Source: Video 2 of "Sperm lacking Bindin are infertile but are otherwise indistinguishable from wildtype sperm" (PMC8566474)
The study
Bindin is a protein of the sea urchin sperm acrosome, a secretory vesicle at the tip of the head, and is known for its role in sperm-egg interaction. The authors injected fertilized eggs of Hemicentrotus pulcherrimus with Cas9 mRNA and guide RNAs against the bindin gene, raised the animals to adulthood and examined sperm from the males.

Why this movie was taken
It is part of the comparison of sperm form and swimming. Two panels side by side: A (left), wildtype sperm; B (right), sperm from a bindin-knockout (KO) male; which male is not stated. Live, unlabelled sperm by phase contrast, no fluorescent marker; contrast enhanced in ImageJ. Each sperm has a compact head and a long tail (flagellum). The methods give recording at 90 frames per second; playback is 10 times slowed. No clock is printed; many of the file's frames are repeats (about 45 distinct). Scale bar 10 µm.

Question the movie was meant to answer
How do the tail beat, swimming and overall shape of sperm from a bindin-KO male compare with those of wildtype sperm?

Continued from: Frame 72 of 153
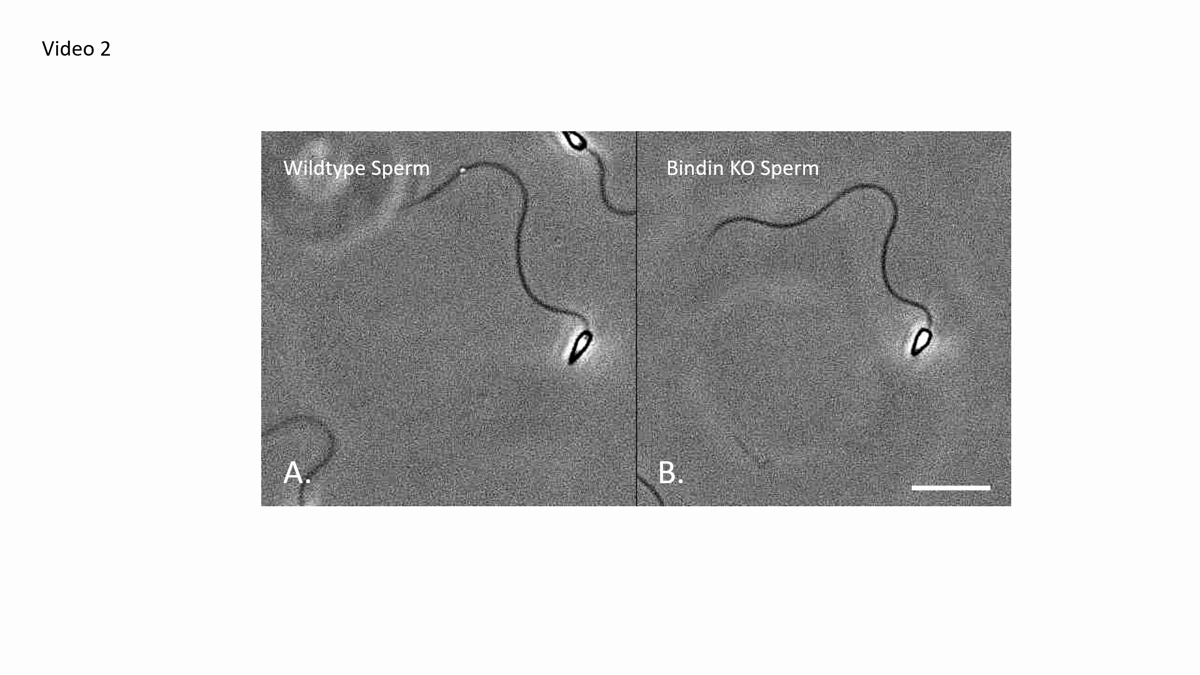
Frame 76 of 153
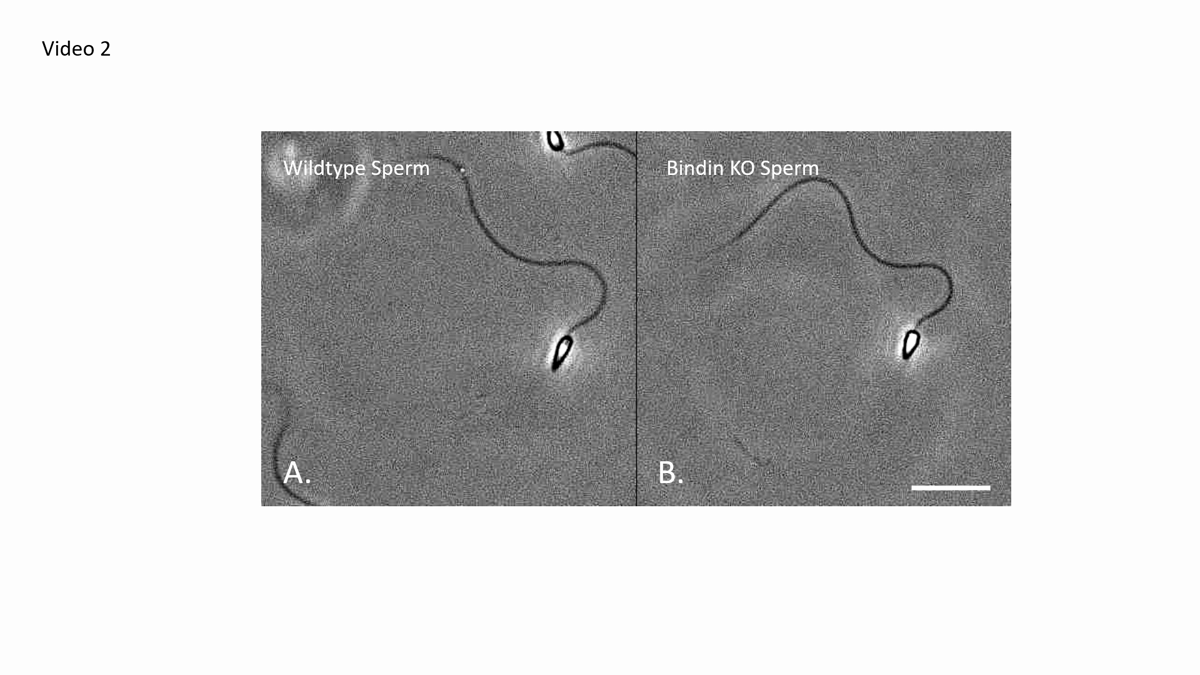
Both axonemes have grown the fresh basal hook into a full outer bend and sent it tailward, and the base is starting to turn back inward as dynein sliding probably changes sides again. The hook's peak is now about 7–8 µm behind the wildtype head and 6.5–7 µm behind the KO head. The older outer bend has moved roughly 10–12 µm further in both cells, reaching the distal flagellum. If one image (about 11 ms) has passed, that is close to 1 mm/s, and the sequence since the last basal reversal still fits about 35–40 beats per second.

Both heads recoil slightly counterclockwise, the wildtype by about 5–10° and the KO by about 15°. This time the KO head rocks at least as much, so I would not treat reduced rocking as a consistent KO trait. The wildtype head shifts about 2.5 µm and the KO about 1.5 µm, partly through sideways swing, so a modest KO lag remains possible without evidence that Bindin causes it.

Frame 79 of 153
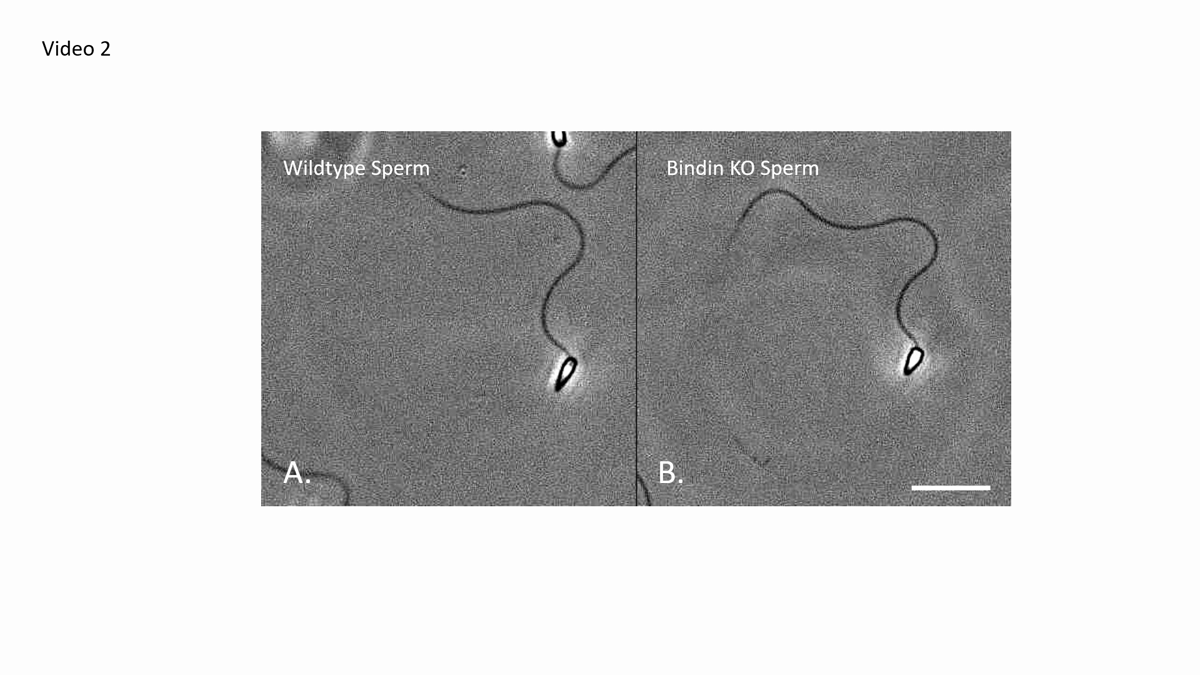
Each axoneme has completed its switch at the base: an inward bend now sits about 6 µm behind the wildtype head and 5–6 µm behind the KO head, probably because the opposite set of dyneins has taken over sliding there. The outer bend made before it has moved from about 9 to 21 µm along the wildtype flagellum and from about 7 to 17 µm along the KO one. In one image (about 11 ms) that is roughly 1.1 and 0.9 mm/s, the same inequality as before. The older KO bend moves from about 32 to 41 µm, so its distal axoneme still conducts waves.

The heads barely yaw this time, the wildtype by a few degrees and the KO by about 10°, both clockwise. Recoil may be near a turning point, leaving most displacement forward: roughly 2.7 µm for wildtype and 2.2 µm for KO. The KO shortfall remains small; a slower wave at a similar beat rate could account for it. Another KO flagellum has re-entered at the panel edge.

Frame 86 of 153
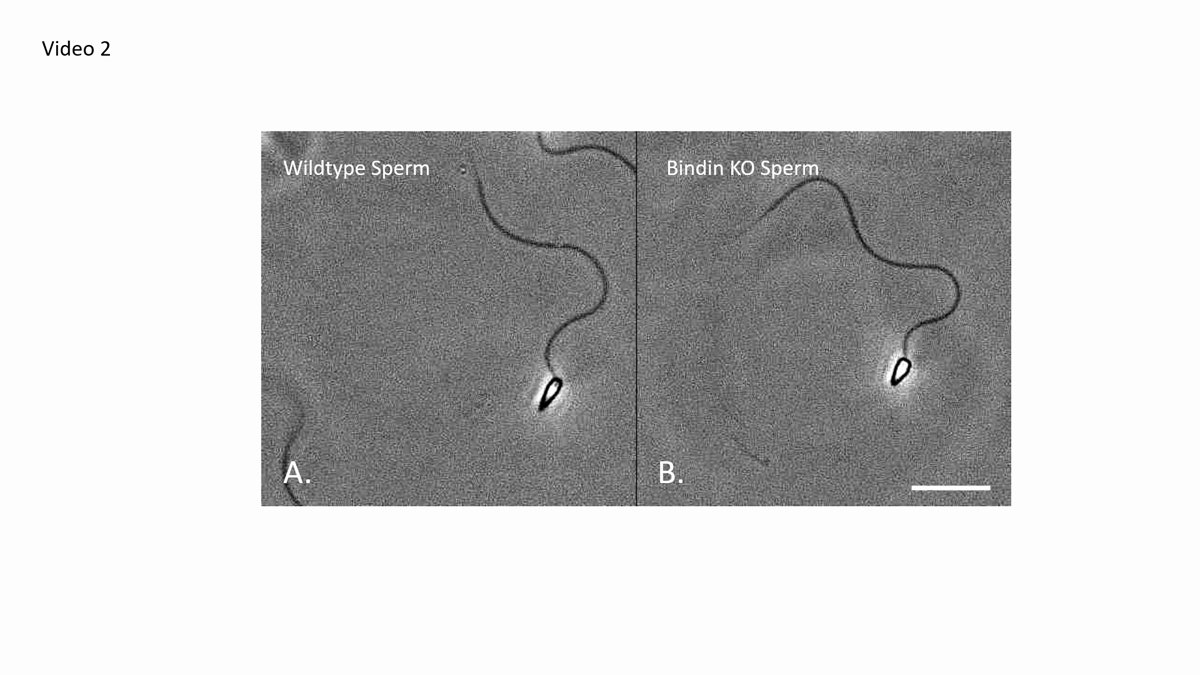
Each axoneme completes most of another beat. As the base bends outward, both heads recoil clockwise by about 20°; the base then reverses inward and the heads swing most of the way back. This equal rocking supports dropping head yaw as a KO trait.

The new outer bend is now about 15 µm along the wildtype flagellum but only 11–12 µm along the KO one, after starting at about 5 µm in both. The KO cell has slipped slightly behind since the two were in phase two beats ago. It may beat a few percent slower, though sparse sampling and tracing error could account for much of that. If two images (about 22 ms) have passed, the beats run at roughly 35–40 per second.

The wildtype head advances about 3 µm and the KO about 2 µm. A slightly slower beat could contribute to this recurring shortfall, but cell-to-cell variation explains it as well as Bindin loss does. The older KO bend still reaches about 36 µm, so distal conduction is intact.

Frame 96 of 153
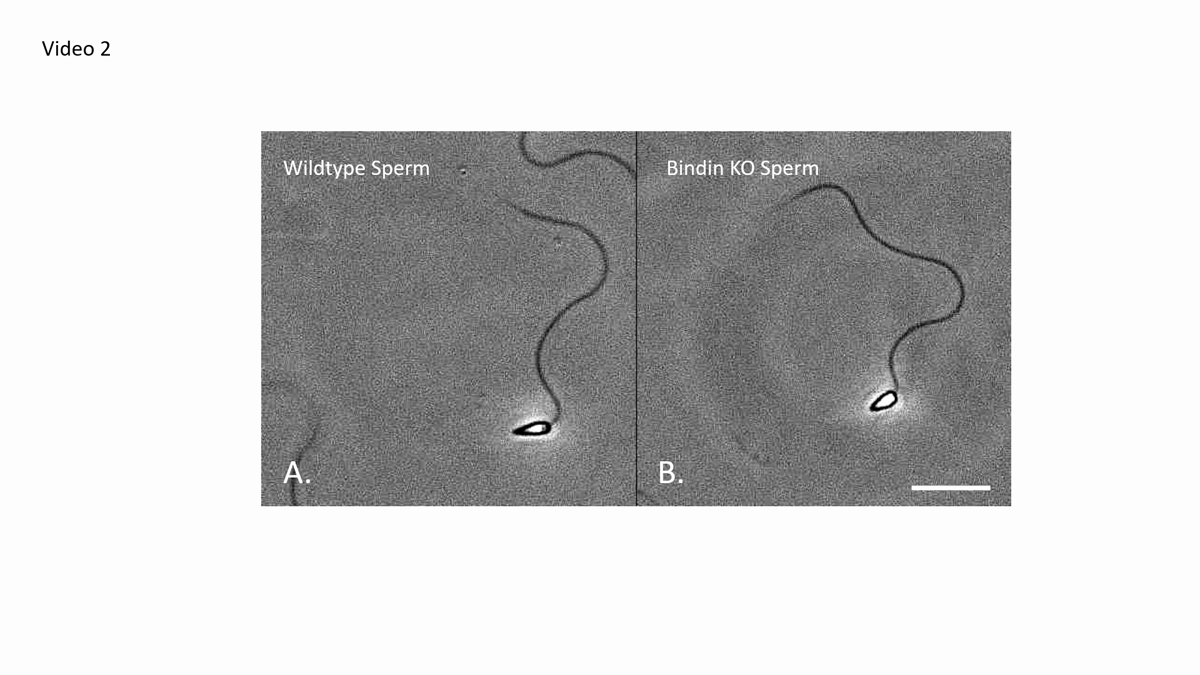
Both axonemes complete one full beat and begin the next, but the wildtype cycle is pulling ahead. The main outer bend now lies about 27 µm along the wildtype flagellum and 18 µm along the KO one, compared with about 16 and 12 µm for its predecessor. The wildtype base has already turned outward into a fresh hook, while the KO base is still mostly in its inward phase. If three images (about 33 ms) have passed, the rates are near 39–40 beats per second for wildtype and 37 for KO.

The growing phase gap strengthens my suggestion of a slower KO beat. The KO cell began the recording about a quarter of a cycle ahead and is now about a fifth behind, which amounts to a beat roughly 4% slower; individual variation could produce this.

Both heads yaw clockwise, recover and yaw again, ending about 50° round in wildtype and 30° in KO; the phase difference probably explains much of this inequality. The wildtype head advances about 5 µm and the KO 4.4 µm, so propulsion remains similar.

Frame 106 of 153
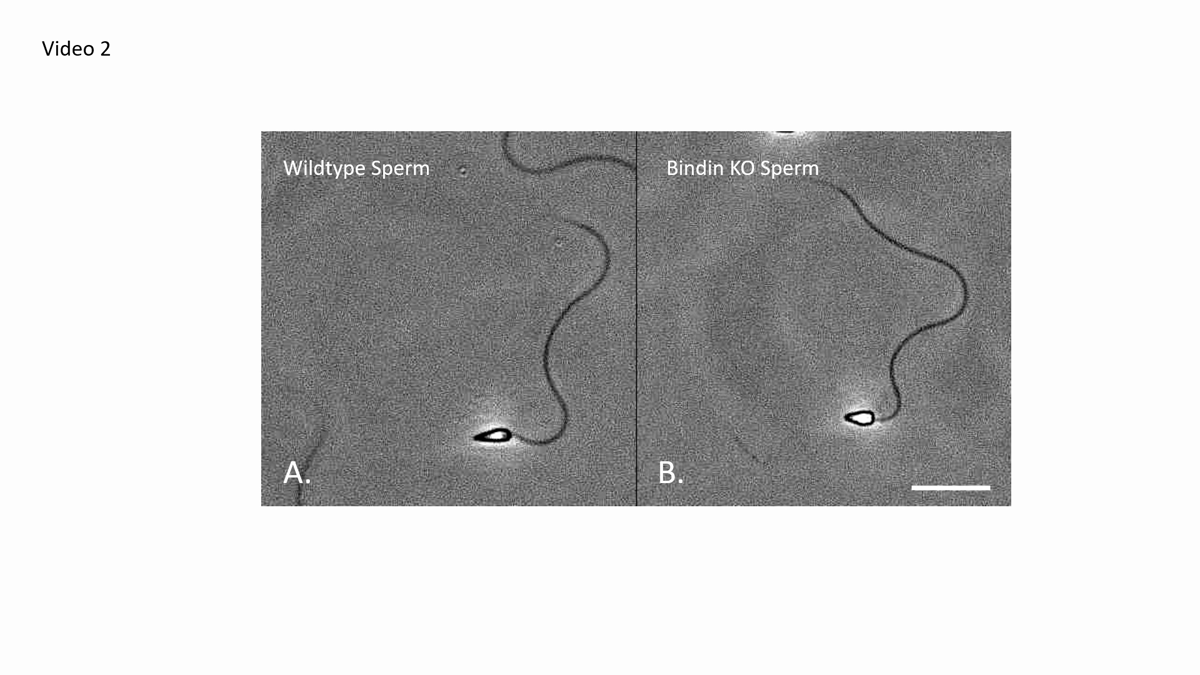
Both axonemes complete about one and a quarter beats, the KO slightly less. The main outer bend lies about 34 µm along the wildtype flagellum and 24 µm along the KO one, each about 6 µm beyond its predecessor's position at the start. If three images (about 33 ms) have passed, the wildtype beats at nearly 39 per second and the KO at about 36. The KO now has almost the shape the wildtype had at the start. The phase gap has widened again, from about a fifth to nearly a third of a cycle, which fits a KO beat a few percent slower.

The wildtype head swings counterclockwise and then clockwise; the KO head starts clockwise, recovers and swings back, matching its later phase. The heads advance about 5.2 and 3.7 µm. The KO shortfall is larger than so small a difference in rate would give, so its shorter, slower waves or individual variation probably contribute. A second KO head appears at the panel edge.

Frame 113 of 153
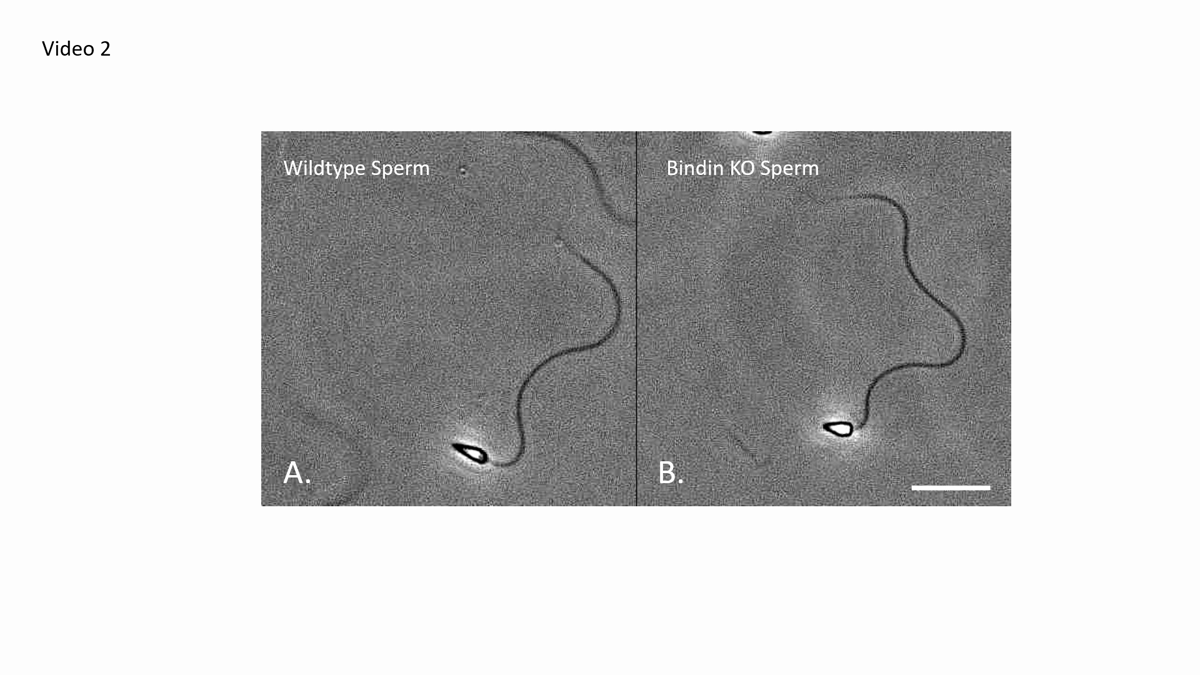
Each axoneme completes most of another beat, and over this short stretch the KO keeps pace. The outer bend near the base moves from about 5 to 17 to 30 µm along the wildtype flagellum, while the KO one starts at the base and reaches about 10 and then 20 µm; a fresh outer hook forms behind each head. If two images (about 22 ms) have passed, the waves run near 1.1 mm/s in wildtype and 0.9 mm/s in the KO, and both cells beat at about 38 per second. The lag stays at a little under a third of a cycle. One matched interval does not undo the slow loss of phase seen since the start, so the KO beat is probably still a few percent slower on average.

Both heads swing counterclockwise and then back clockwise, as expected from recoil when basal sliding switches sides. They advance about 3.6 µm in wildtype and 3.1 µm in KO. The older KO bend runs out beyond 40 µm, so its distal axoneme still conducts. A neighbouring wildtype flagellum sweeps close to the wildtype tail tip without visibly disrupting its wave.

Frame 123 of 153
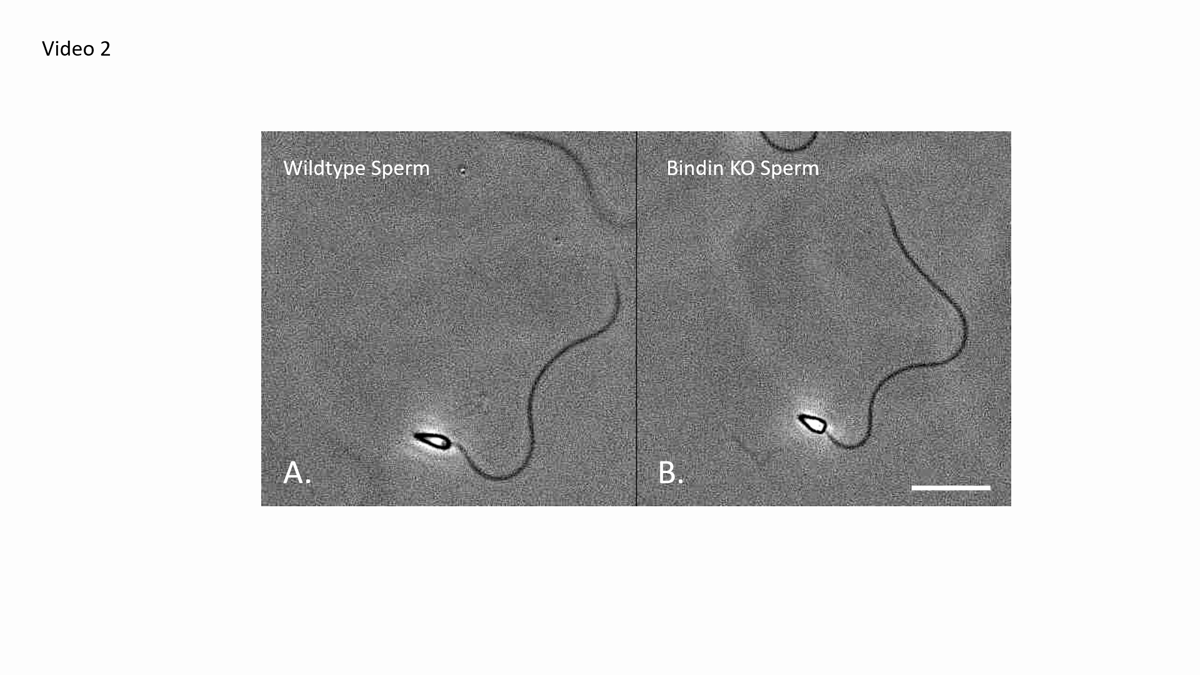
Both axonemes complete about one and a quarter beats, and the KO matches the wildtype cycle. Each new outer bend sits farther tailward than its predecessor did at the start, at about 9 µm on the wildtype flagellum and 4–5 µm on the KO one. If three images (about 33 ms) have passed, both beat near 38 per second. The KO now resembles the wildtype cell's starting shape, so the phase lag is steady for now.

A neighbouring wildtype flagellum almost exactly regains its shape over the same interval, and its bends step tailward by about a third of a cycle per image, so it beats near 30 per second. Wildtype sperm therefore differ from one another more than these two cells do, a caution against blaming small gaps on Bindin loss.

The heads advance about 5 µm in wildtype and 3.4 µm in KO. With nearly equal beat rates, the KO gains less per beat, probably because its waves are shorter, so each beat sends a bend less far. At the panel edge, a KO head and a tail loop appear alternately, probably one more beating cell.

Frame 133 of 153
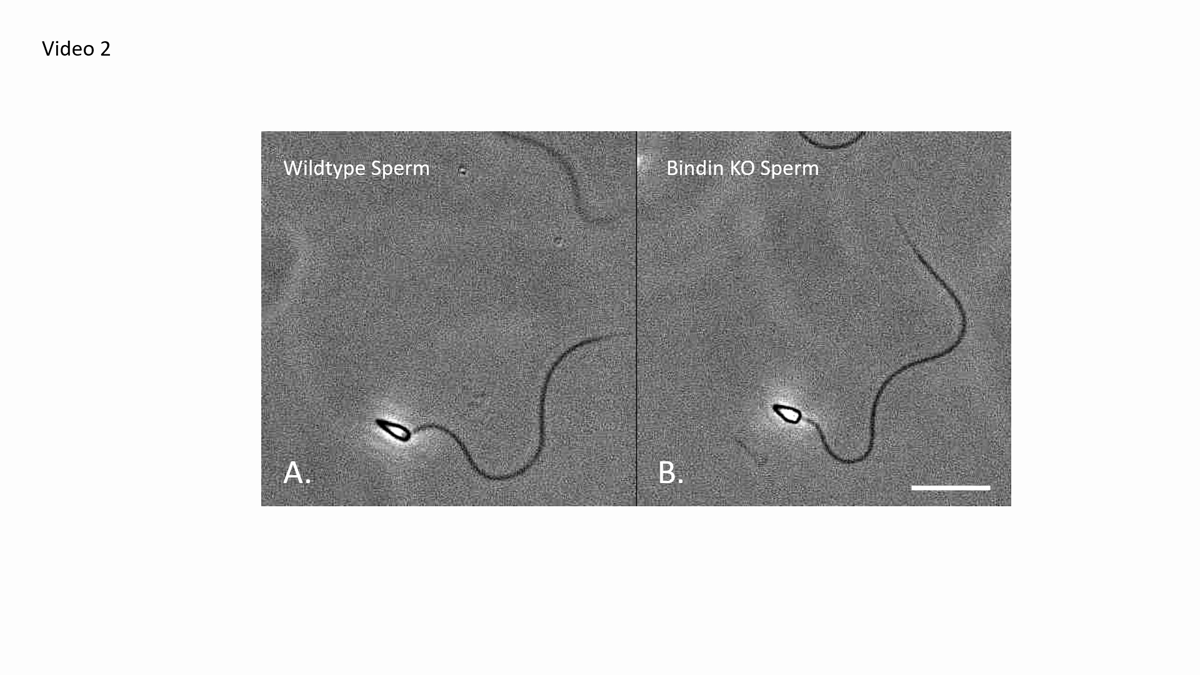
Both axonemes complete about one and a fifth beats, again in step. Each new outer bend ends about 5 µm farther tailward than its predecessor began, at about 14 µm on the wildtype flagellum and 8–9 µm on the KO one. If three images (about 33 ms) have passed, both beat near 36 per second, and the KO still repeats the wildtype shape about a third of a cycle later.

As basal sliding probably switches sides, the wildtype head yaws clockwise and partly recovers; the KO head first swings counterclockwise, then clockwise, then partly back.

The heads advance about 5.2 and 3.4 µm. Summed over the last four intervals, the wildtype gains roughly 19 µm and the KO 14 µm, so head swing alone no longer explains the gap: this KO cell probably swims about a quarter slower at a matched beat rate. Waveform or closeness to a surface could cause that, and one cell cannot implicate Bindin. The neighbouring wildtype flagellum again nearly regains its shape, supporting its slower beat.

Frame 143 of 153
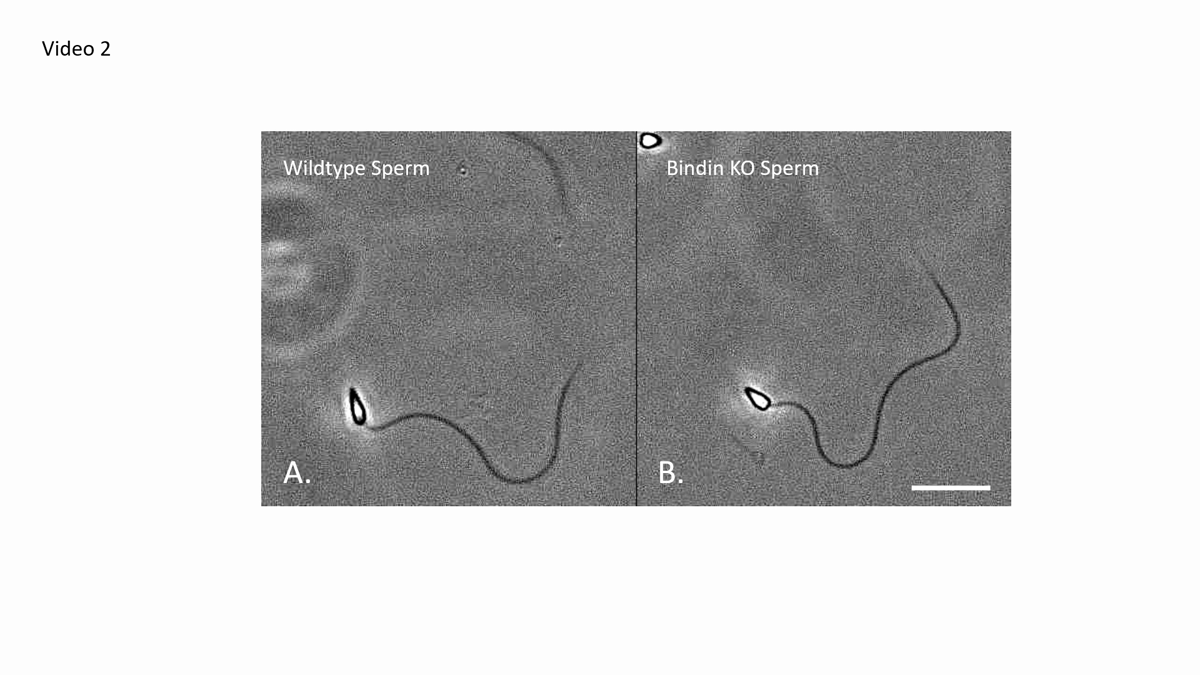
Both axonemes run through about one and a quarter beats, and the KO again takes up the wildtype's starting shape about a third of a cycle later. The new outer bend ends near 25 µm along the wildtype flagellum and 15 µm along the KO one, about 9 and 6 µm beyond where its predecessor began. If three images (about 33 ms) have passed, both beat at about 38 per second; the larger step on the wildtype flagellum comes from its longer wave.

As basal sliding switches sides, the wildtype head yaws clockwise, partly recovers and yaws again. The KO head rocks less, ending at a different phase. They advance about 5.6 and 4.2 µm, so the KO is still slower here.

Another KO head has entered at the panel edge, ahead of its own flagellum and apart from the tail loop still beating nearby. Its tip looked short as it came in, without the long narrow point of the wildtype heads, but the edge cuts this head in every view. It is a hint that bluntness is not confined to one KO cell, not a second measurement, and the acrosome remains unresolved.

